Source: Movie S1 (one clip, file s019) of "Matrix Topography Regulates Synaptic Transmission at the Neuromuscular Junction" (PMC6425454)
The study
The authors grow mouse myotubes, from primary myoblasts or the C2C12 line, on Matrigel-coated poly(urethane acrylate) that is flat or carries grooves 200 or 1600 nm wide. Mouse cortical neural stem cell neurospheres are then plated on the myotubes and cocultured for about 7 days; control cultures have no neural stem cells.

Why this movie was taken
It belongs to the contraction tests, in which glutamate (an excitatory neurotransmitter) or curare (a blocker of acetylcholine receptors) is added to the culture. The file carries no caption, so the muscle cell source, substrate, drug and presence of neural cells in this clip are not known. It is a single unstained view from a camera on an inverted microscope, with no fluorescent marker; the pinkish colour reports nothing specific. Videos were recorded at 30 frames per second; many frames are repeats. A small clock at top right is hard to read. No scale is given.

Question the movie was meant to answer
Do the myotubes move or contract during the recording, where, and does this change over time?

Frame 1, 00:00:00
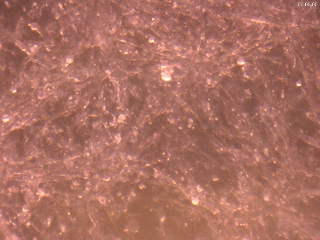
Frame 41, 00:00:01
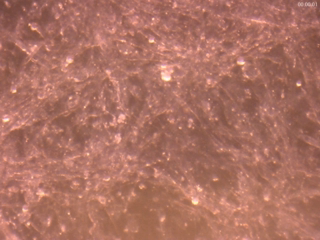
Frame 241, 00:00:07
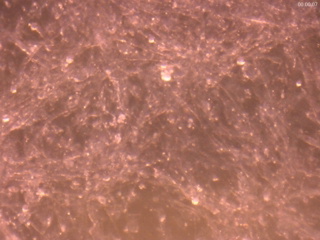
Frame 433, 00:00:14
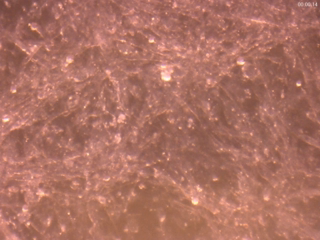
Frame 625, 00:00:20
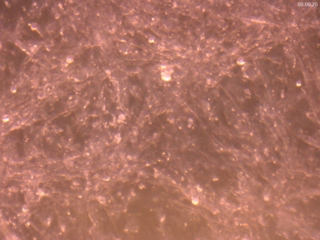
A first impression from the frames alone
One myotube bundle slows progressively and stops while its pulls stay full-sized. The notes record about three twitches every two seconds at first, about one per second by 00:00:20, one every 1.3 seconds by 00:00:24, a gap of about three seconds, a last full-sized pull near 00:00:29, then silence to the end. The intervals lengthen while displacement does not shrink. Established: fatigue or calcium depletion of the contractile system usually reduces force, whereas weaker excitation can reduce frequency alone. Inference: the change lies upstream of the sarcomeres, for example slow membrane adaptation, rundown of a pacemaker, waning neural input or spreading receptor block. The background does not predict a stop in one fibre before the dimming. The contact sheets alone are too coarse to recheck the intervals.

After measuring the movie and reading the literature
One muscle fibre bundle slows, then stops twitching
In one culture clip, a single bundle of muscle cells twitched ever more slowly over 29 seconds and then fell still while its pulls stayed near full size, before the likely moment of drug addition; nearby cells also twitched less often but did not stop for good.

What cannot be tested comes first: there is no voltage, calcium or fast recording, and this is one train in one movie, so no cause is shown.

A bundle of myotubes at the lower right twitches, slows and falls still at 29 s. The file holds about three distinct images per second. The first 17 pulls come on every second image, exactly at the sampling limit, so the early rate is uncertain and a simulation could not settle it. From frame 380 the rhythm is resolved: across 15 pulls the interval grows from 0.7 to 3.1 s (rho 0.90; none of 20,000 shuffles matched it), with no loss of pull size (rho +0.24). Compared with the first ten seconds, pulls are 10-20% smaller, depending on the measure. So the first reader's 'full-sized' is nearly right, not exactly. Afterwards the bundle lies still within 0.016 px noise to the end of the file, 21 s later.

The stop comes before the brightness dip at frames 1000-1147. I infer that the dip marks drug addition, since similar dips occur in the other MP4 clips. Curare is then a poor cause. Neural input is also doubtful: file counts, durations and one matched AVI suggest the MP4 clips are the no-neuron controls of Figure S6, but no file is labelled.

One result narrows the claim. The four other clear sites in the field also fire less in the second epoch (for example 11 to 5 and 7 to 5 images with a pull), and two pause for a time before resuming. Their own interval trends, where tested, are not significant. The bundle's smooth slowing is distinct, but a mild shared fall in excitability, for instance from cooling or light, cannot be excluded, and its silence may be a long pause.

The upstream interpretation is favoured because rate and pull size come apart, but the choice between a fibre's own pacemaker running down and a shared change is open.

The source paper pools regions and does not report this. Nerve-free myotube firing set by membrane currents is documented, so this is a new instance of a known behaviour. None of five other movies repeats it, though only s017 and s018 offer clear comparison trains. The value is cautionary: contraction can cease within the window used to score curare. The decisive test is repeated filming of untreated, nerve-free cultures at constant temperature and true 30 Hz or faster, with voltage or calcium imaging.

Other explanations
1. Culture-wide fall in excitability (cooling, lamp, handling) as the main cause: about 17%. For: 5 of 5 clear sites fire less in the second epoch. Against: others resume or continue; no significant single-site trend.
2. Waning neural input: about 8%. Needs a coculture; the clip is probably not one.
3. Aliasing of a faster rhythm: about 5%. The first 17 pulls alone cannot exclude it. Against: resolved spacing of 2, 3, 4, 5, 9 images; split pulls sum to a full pull in two clean cases (0.176, 0.160), with a third ambiguous merged case (0.371); the silent bundle lies slightly towards rest, not held pulled.
4. Contractile fatigue or calcium depletion as sole cause: about 5%. The early 10-20% drop fits, but size does not fall as intervals triple.
5. Chance pause in an irregular firer: about 3%; single train, selected after viewing.
6. Curare: about 1%. Slowing starts some 20 s before the inferred addition.
7. Drift, focus or compression: below 1%; control boxes lack the pulses.

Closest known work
Nearest opened: PMC6190753 (passages). Aneural mouse myotubes fire and contract without nerve; activity fluctuates over days; >1 Hz firing attributed to Na+, Ca2+ and Ca2+-activated K+ currents. Same: autonomous activity. Left as new: only one mechanical train whose interval lengthens to a stop with nearly kept pull size; the passages read do not show this.
PMC5095645 (passages): spontaneous bursts in rat myotubes without neurons; hyperpolarisation lowers subthreshold event frequency. No contraction size against interval.
PMC4273590 (passages): denervated fibres fibrillate through Na+ channels; cites Purves and Sakmann 1974, not opened. Recalled and untested: fibrillation trains may slow before stopping, which would make this fully known.
PMC4672046: opened, search words had no match.
PMC6425454: source paper, passages opened.
PMC10427763, PMC11461784: not opened.

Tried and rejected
Drift or dimming as cause: rejected; the dip starts about 4 s after the last pull. Half-size pulls as failing contraction: rejected on two clean split cases. Hidden fast twitching by blur: insensitive, no verdict. Exposure simulation: not decisive for the early part. Purely local event with unaffected neighbours: I first held this and withdraw it; the four other clear sites also fire less. Two further s019 sites, (0,239) and (86,173), are low-skew, near noise, and do not decline from first to second epoch (7 to 9, 8 to 12). Not tested: s014-s016, s022-s025 and eleven AVIs (five-movie limit).

